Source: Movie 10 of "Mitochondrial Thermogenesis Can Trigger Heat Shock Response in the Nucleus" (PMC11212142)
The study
The authors use cultured mammalian cells to ask whether heat produced by mitochondria affects heat shock factor 1 (HSF1), a heat-sensitive transcription factor. They treat cells with FCCP, a protonophore that carries protons into the mitochondrial matrix and uncouples respiration, and follow HSF1 by imaging and other methods.

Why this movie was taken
It is one of several live recordings testing FCCP in different cell lines. Human A549 cells stably express HSF1-EGFP (green, shows where HSF1 is). Single panel, live confocal imaging. Medium schedule given in the movie legend: 0-30 min normal growth medium, 30-35 min medium with FCCP, 35-67 min normal growth medium again. The FCCP dose is not stated for this movie (100 µM in the paper's other experiments). The printed clock (Zero Based Time) runs from about 1 min to 67 min over 67 frames, so about 1 min per frame. Scale bar 10 µm. The movie was identified by file order and its length.

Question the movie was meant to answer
Does the distribution of HSF1-EGFP within the cells change at any point across the medium changes, and if so, when, where and for how long?

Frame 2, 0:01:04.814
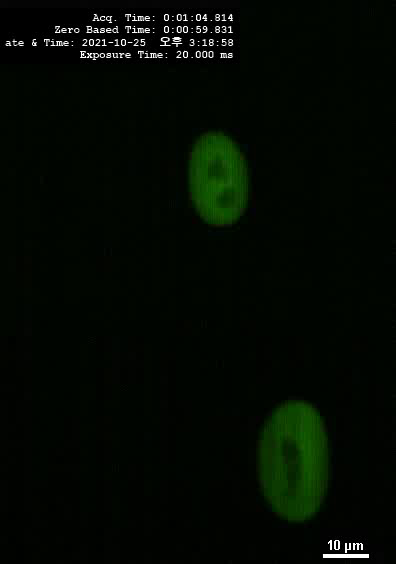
These two A549 cells are at rest, with HSF1 spread through the nucleoplasm and no sign of a heat shock response. HSF1-EGFP fills both oval nuclei fairly evenly and is depleted from the nucleoli, seen as two dark patches in one nucleus and an elongated one in the other. I see no bright foci, and the cytoplasm is too dim to show the cell outlines, so nearly all detectable HSF1 is already nuclear. A response here would therefore more likely appear as redistribution within the nucleus than as import.

From other work, unstressed HSF1 is largely monomeric and restrained by chaperones such as HSP70 and HSP90. Heat or misfolded protein lets it trimerize and bind heat shock elements; in human cells it also gathers in nuclear stress bodies on pericentromeric satellite III repeats.

The mitochondria are unlabelled. Normally their proton gradient drives ATP synthesis; FCCP will let protons leak back into the matrix, so respiration releases more of its energy as heat. The experiment asks whether HSF1 senses that. FCCP can also lower ATP and acidify the cytosol, which HSF1 localization alone cannot separate from warming. About 29 minutes of normal medium remain as the baseline.

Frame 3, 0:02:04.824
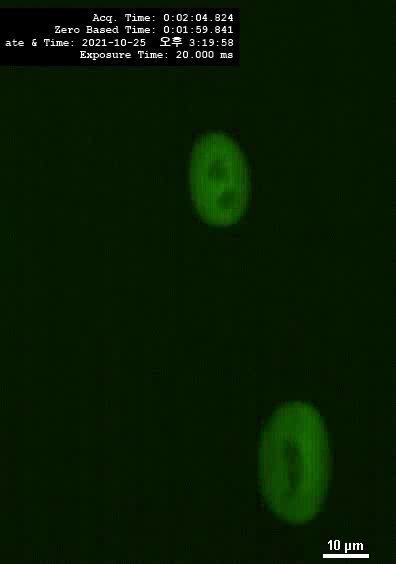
Both cells remain at rest one minute later, still in normal medium, and HSF1 has not redistributed. HSF1-EGFP is still spread through the nucleoplasm, the same nucleoli exclude it, and no foci have formed, so neither the imaging light nor the culture conditions have provoked visible stress-body assembly so far.

The faint signal that now fills the field is not HSF1 leaving the nucleus: it rises evenly everywhere, without outlining cell bodies or grading away from the nuclei, so it is most likely a shift in background or display level. The same shift probably accounts for the slightly brighter nuclei and shallower nucleolar contrast, since making more HSF1-EGFP or moving it into nucleoli would not also brighten the whole field. Later changes in overall brightness therefore cannot by themselves be read as changes in HSF1 amount; its pattern within each nucleus is the safer readout.

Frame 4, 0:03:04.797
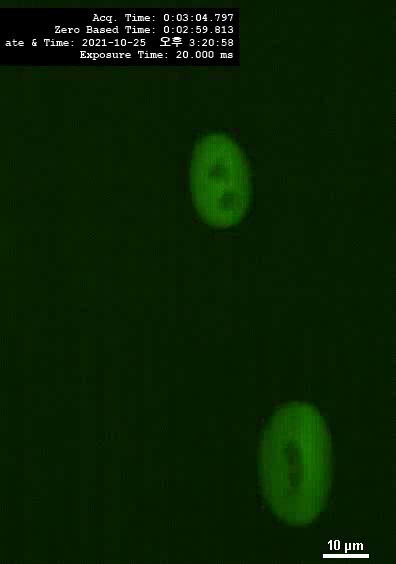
HSF1 stayed in its resting distribution over this third minute of normal medium. In both cells HSF1-EGFP still fills the nucleoplasm smoothly, the same nucleoli exclude it (two in one nucleus, one elongated in the other), and no foci have appeared. The tagged protein is therefore not visibly concentrating at any nuclear site, as expected if most HSF1 is still held inactive by chaperones, although a diffuse pattern cannot by itself show whether it is monomeric.

The surroundings brightened slightly again, evenly and without tracing any cytoplasm, which fits the earlier reading of a background or display shift rather than HSF1 export. Both nuclei keep their shape and nucleolar layout, so nothing suggests that the cells are stressed by the imaging. With about 27 minutes left before FCCP, this stability strengthens the baseline against which any later focus formation can be judged.

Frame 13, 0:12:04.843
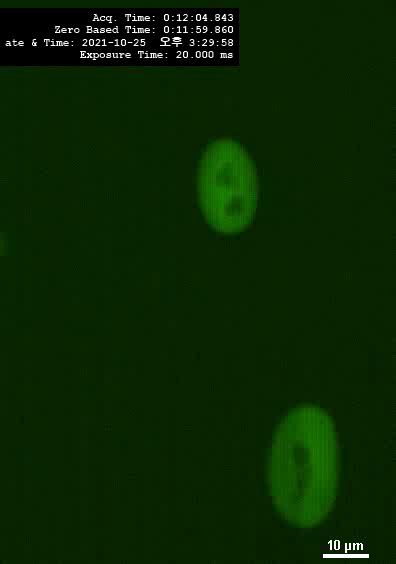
HSF1 held its resting distribution through nine more minutes of normal medium. In both cells HSF1-EGFP remains diffuse in the nucleoplasm and excluded from the nucleoli, and no foci form at any point. The lower cell's nucleus is somewhat brighter along one side, but it already was at 3 minutes; this broad gradient probably reflects nuclear thickness or tilt rather than HSF1 gathering at particular chromatin sites. Its elongated nucleolus now looks more like two joined lobes, a small change that could come from slight rotation or focus.

Both nuclei shifted by about 1.5 to 2 µm in broadly the same direction, which suggests mostly stage drift, with perhaps a little movement of each cell. A faint patch that came into view at the field's edge is probably a neighbouring nucleus brought in by that drift.

The baseline now spans 12 minutes of repeated imaging without visible stress-body assembly, with about 18 minutes left before FCCP.

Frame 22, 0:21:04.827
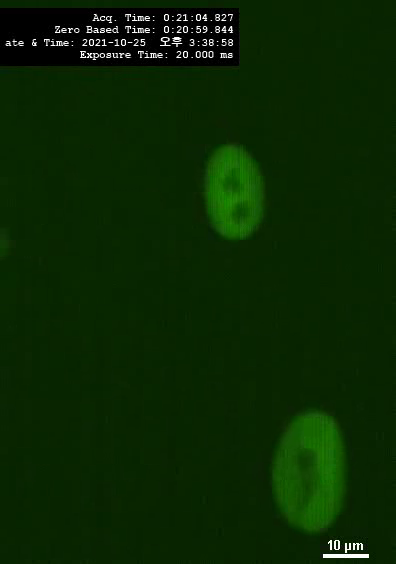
HSF1 stayed in its resting state through another nine minutes in normal medium. HSF1-EGFP remains diffuse in the nucleoplasm of both cells and excluded from the same nucleoli, and no foci appear, even briefly. Individual HSF1 molecules are probably still exchanging rapidly between chromatin and nucleoplasm, as reported for this factor in other work, but without enough retained at any site to stand out.

The lower cell's elongated nucleolus again reads as one continuous, tapering body, so the two-lobed look noted at 12 minutes was probably a passing effect of focus or image quality, not nucleolar remodelling. Both nuclei moved a further 2 µm or so together, and the neighbouring nucleus came slightly further into view, which supports stage drift over cell migration.

Twenty-one minutes of repeated imaging have thus left HSF1 visibly undisturbed, with about nine minutes of baseline remaining before FCCP.

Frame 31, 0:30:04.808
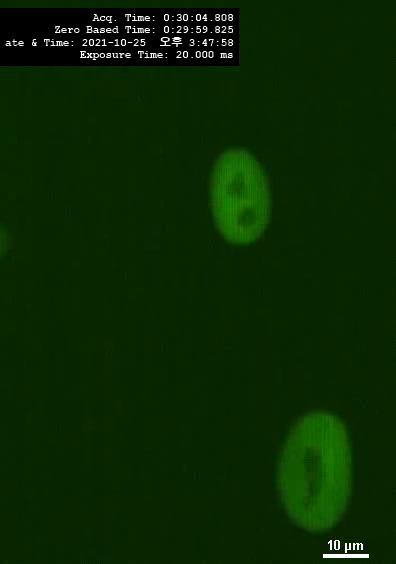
HSF1 ends the baseline in its resting distribution, at about the moment FCCP medium is due. In both A549 cells HSF1-EGFP stays diffuse in the nucleoplasm and excluded from the nucleoli, with no foci forming over these nine minutes. The lower cell's elongated nucleolus looks more ragged and segmented only at the end, so focus or image quality is again a likelier cause than nucleolar stress.

The upper nucleus moved about 1 µm closer to the lower one while both shifted sideways by a similar amount, and the neighbouring nucleus came no further into view. The earlier attribution to mainly stage drift therefore needs softening: individual cells or nuclei are probably moving slightly too, as living adherent cells do.

Half an hour of imaging has thus produced no visible stress-body assembly. If FCCP activates HSF1, foci should emerge from this smooth nucleoplasm; this frame is too close to the switch to show the drug's effect.

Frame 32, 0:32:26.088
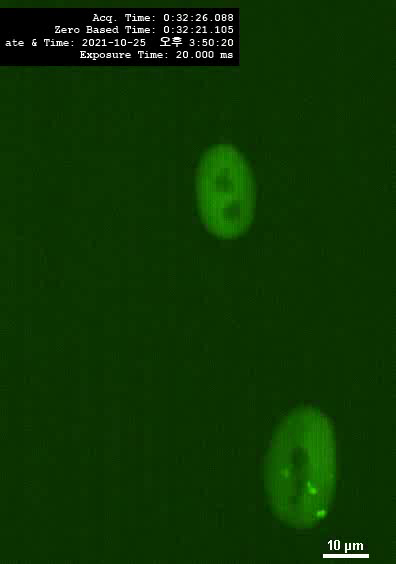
HSF1 has begun to gather into foci in the lower cell, about two minutes into the scheduled FCCP exposure. Bright clusters of HSF1-EGFP sit beside the elongated nucleolus and near the nuclear edge, with a fainter spot on the nucleolus's other side. No frame was recorded after 30:04 until this one, so assembly began somewhere within those 2 min 20 s.

The same nucleus pays for its foci: its diffuse HSF1-EGFP, above background, has dropped by about 13%, while the upper cell's has not. Together with the speed, this points to existing molecules being relocated, probably by trimerizing and being retained on chromatin, and not to new synthesis; a small tilt or focus shift could add to the drop. Most HSF1 remains diffuse.

The few discrete sites resemble nuclear stress bodies on satellite III repeats, which A549 cells do form after heat [PMC13705371], though no DNA marker confirms that here. The upper cell still shows only diffuse HSF1, so the two cells differ in threshold or timing, unless its foci lie outside the plane.

The timing fits uncoupled mitochondria warming the cell, but ATP loss, acidification or the medium exchange itself could contribute. Both nuclei shifted about 3 µm together, probably because the exchange disturbed the dish.

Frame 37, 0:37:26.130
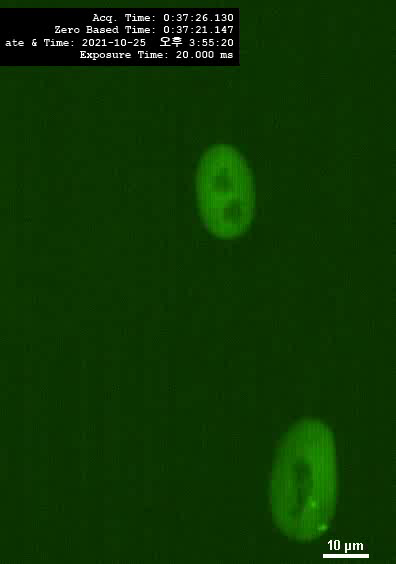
HSF1 is leaving its foci in the lower cell, about two minutes after the scheduled return to normal medium. Its clusters first brightened in place and stayed strong from about 33 to 35 minutes, when they held at least 7% of the HSF1-EGFP in this plane. They kept about two thirds of that excess at 36:26 and about a sixth now. The weaker focus across the nucleolus was the first to dim, already down by about a quarter at 35:26, and is now gone; faint remnants persist at the two stronger sites.

The diffuse HSF1 in the same nucleus has recovered to its resting level as the foci shrank, while the upper cell's barely changed. HSF1 is therefore returning to the nucleoplasm, and simple defocus or loss of protein would not explain this reciprocal change.

Such quick release suggests that retention needs a continuing stimulus. In heat-shocked HeLa nuclei, bound HSF1 comes off within about a minute [PMC3704536], so foci should empty quickly once binding is no longer renewed. As FCCP washes out, the proton gradient probably recovers and extra warmth would dissipate, but ATP and pH could recover too. Newly made HSP70 probably acts too slowly.

The upper cell formed no visible foci during exposure. The lower nucleus moved almost 3 µm while the upper stayed put, and became nearly 10% narrower than at rest, so that cell probably also changed shape, although tilt could contribute.

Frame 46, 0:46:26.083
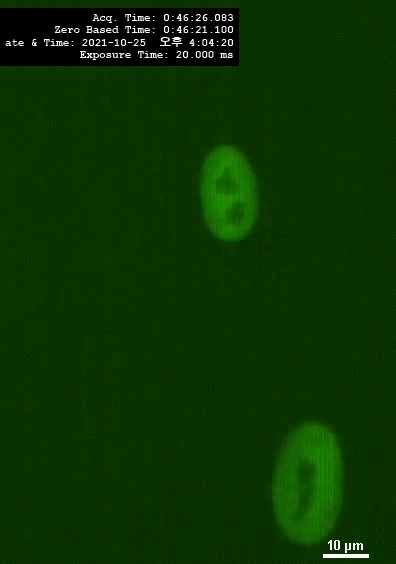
HSF1 has finished leaving its foci, and the lower cell is back to its resting distribution. The remnant beside the nucleolus is lost by about 38 minutes; the one near the nuclear edge lingers very faintly and reaches the level of the surrounding nucleoplasm by about 39 to 40, some four to five minutes after the scheduled return to normal medium. HSF1-EGFP then stays diffuse and excluded from the elongated nucleolus through 46 minutes, with no second wave. Foci were therefore visible for at least six minutes and, allowing for the unrecorded onset, for ten at most.

The whole cycle fits a reversible shift in where existing HSF1 is retained, not lasting damage: the nucleolus keeps its form, and the nucleus, which narrowed by nearly 10% during the exposure, has regained about half of that width. A smooth pattern does not show that every trimer has returned to chaperone-bound monomer, since some could be active but dispersed. In heat-shocked cells in other work, HSF1 granules also disappear during recovery [PMC8124827], while satellite III transcripts can stay at their sites for hours [PMC9032817]; neither RNA nor target genes are reported here.

The upper cell still forms no foci, so a delayed response looks unlikely. Both nuclei moved just under 1 µm in roughly the same direction, probably by drift.

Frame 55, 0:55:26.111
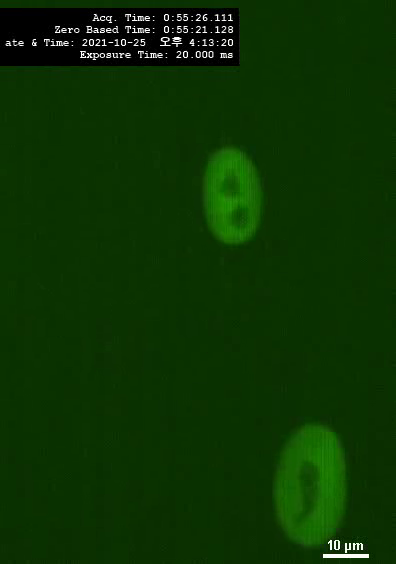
HSF1 stayed in its resting distribution through nine more minutes of recovery, so the lower cell's return to baseline has held for over 15 minutes since its last foci faded, and about 20 since the scheduled FCCP removal. HSF1-EGFP remains diffuse in both nuclei and excluded from the same nucleoli, and no foci return even briefly at the former sites. Both nuclei moved just under 1 µm together, consistent with drift.

This stability suggests that the brief exposure left no stress strong enough to re-form visible foci, although continued HSF1 activity below that level would be missed. It also bears on the medium-exchange alternative: the return to normal medium was scheduled as an exchange too, yet foci faded after it and no new ones followed. That makes FCCP itself the likelier trigger, but only modestly, because the first exchange came with a recording gap and a sudden displacement of both nuclei, whereas the second left neither and may have been gentler. A cell that had just responded could also be temporarily less responsive. None of this separates mitochondrial warming from ATP loss or acidification, since all three could reverse on washout.

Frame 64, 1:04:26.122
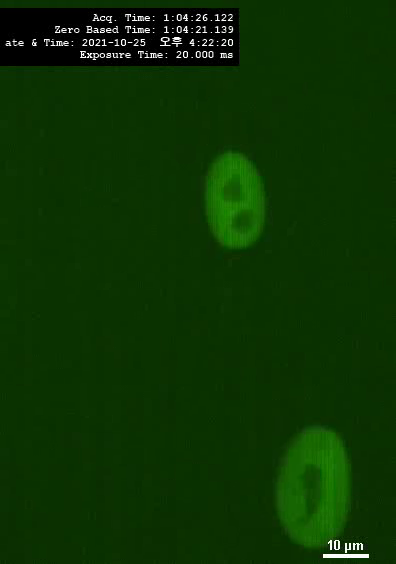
HSF1 stayed in its resting distribution through nine more minutes, so HSF1-EGFP has now been diffuse for about 25 minutes since the last foci faded, and about 29 have passed since the scheduled FCCP removal. It remains excluded from the same nucleoli in both nuclei, and no foci return at the lower cell's former sites. Slight changes in nucleolar outline are within the variation seen at rest, and both nuclei shifted about 1 µm in broadly the same direction, consistent with mostly drift.

The visible response is therefore a single pulse, confined to one of the two cells and closely tied to the exposure. HSF1 probably remains able to respond again, but the cells were not rechallenged, so this is untested. The upper cell's lack of foci need not mean its HSF1 stayed inactive: HSF1 could have bound dispersed genes without clustering, or formed foci outside the confocal plane. Two cells cannot show how common the response is in A549.

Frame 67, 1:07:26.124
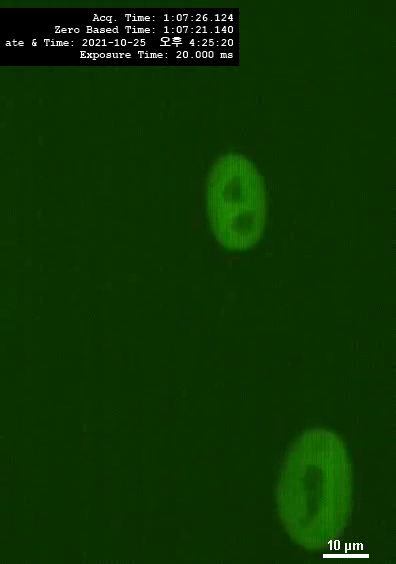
HSF1 ends the recording in its resting distribution, about 32 minutes after the scheduled FCCP removal. In both cells HSF1-EGFP stays diffuse in the nucleoplasm and excluded from the same nucleoli, no foci return, and the nuclei shift together by less than 0.5 µm, consistent with drift.

The answer for these two cells is therefore one brief change within the lower cell's nucleus: existing HSF1 gathered at a few sites by about 32 minutes and was diffuse again by about 39, with no visible export or import. The recovery phase lasted about as long as the baseline, and both were free of foci, so spontaneous clustering is an unlikely explanation.

HSF1 retention thus probably followed the FCCP-induced stress closely. Whether that stress was mitochondrial heat remains open here; it would take measurements of temperature, ATP and pH, plus a mock medium exchange, to decide.

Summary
HSF1 is a stress-responsive transcription factor. In other work, chaperones restrain it at rest, and proteotoxic stress makes it trimerize, bind DNA and, in human cells including A549 [PMC13705371], gather in nuclear stress bodies. In these two A549 cells, HSF1-EGFP began diffuse in the nucleoplasm and excluded from nucleoli, and stayed so through about 30 minutes of normal medium. By 32:26, about two minutes into scheduled FCCP, the lower cell had gathered HSF1 into three foci, two beside its nucleolus and one near the nuclear edge. They brightened in place and stayed strong from about 33 to 35 minutes, then were faint at 37:26 and gone by about 39 to 40, within five minutes of scheduled washout. HSF1 then remained diffuse until 67 minutes. The upper cell formed no visible foci.

As foci formed, diffuse HSF1 in that nucleus fell by about 13%, and it recovered as they faded; the upper cell's did not follow. This reciprocal change and the speed imply relocation of existing HSF1, probably through trimerization and chromatin retention. FCCP uncouples mitochondria and could act through heat, but also through ATP loss or acidification; none was measured here.

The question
Yes, in one of two cells. The lower cell's HSF1 moved from a diffuse pattern into a few nuclear foci, present by 32:26 and gone by about 39 to 40 minutes, so for at least six and at most ten minutes. Frames at 30:04 and 32:26 bracket the onset, with none recorded between; 37:26 shows the fading and 46:26 the full recovery. No import or export was visible, and the upper cell stayed diffuse throughout.

The movie answers when, where and for how long clearly for these cells, but A549 behaviour only partly: two cells, one confocal plane, no mock exchange. The exact exchange moments are unmarked. It does not show that mitochondrial heat was the cause.

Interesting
1. Two cells in the same dish responded differently. The silent nucleus was the brighter one in HSF1-EGFP, so too little reporter is an unlikely reason; chaperone level, mitochondrial activity or cell-cycle stage may differ, or its foci could lie outside the plane. In the study's U2OS recording, all five clearly visible nuclei formed foci during FCCP, but the brighter ones earlier. Z-stacks of many cells with potential and cell-cycle reporters would test this.

2. HSF1 chose a few discrete sites that kept their places, including two beside the nucleolus. These are probably stress bodies on satellite III repeats (moderate confidence); nonspecific condensates are possible. Satellite III FISH, a DNA-binding mutant and repeated FCCP pulses would test identity and site reuse.

3. HSF1 left the foci within minutes of scheduled washout, and the weaker focus faded first, dimming by 35:26 while the others stayed strong. Retention may need continuous stress, or preexisting chaperones may release HSF1 (moderate confidence; the fading order rests on one cell and the strong foci reach the display limit). Longer FCCP exposure, HSP70 inhibition and FRAP, with temperature, ATP and pH sensors, could separate these.

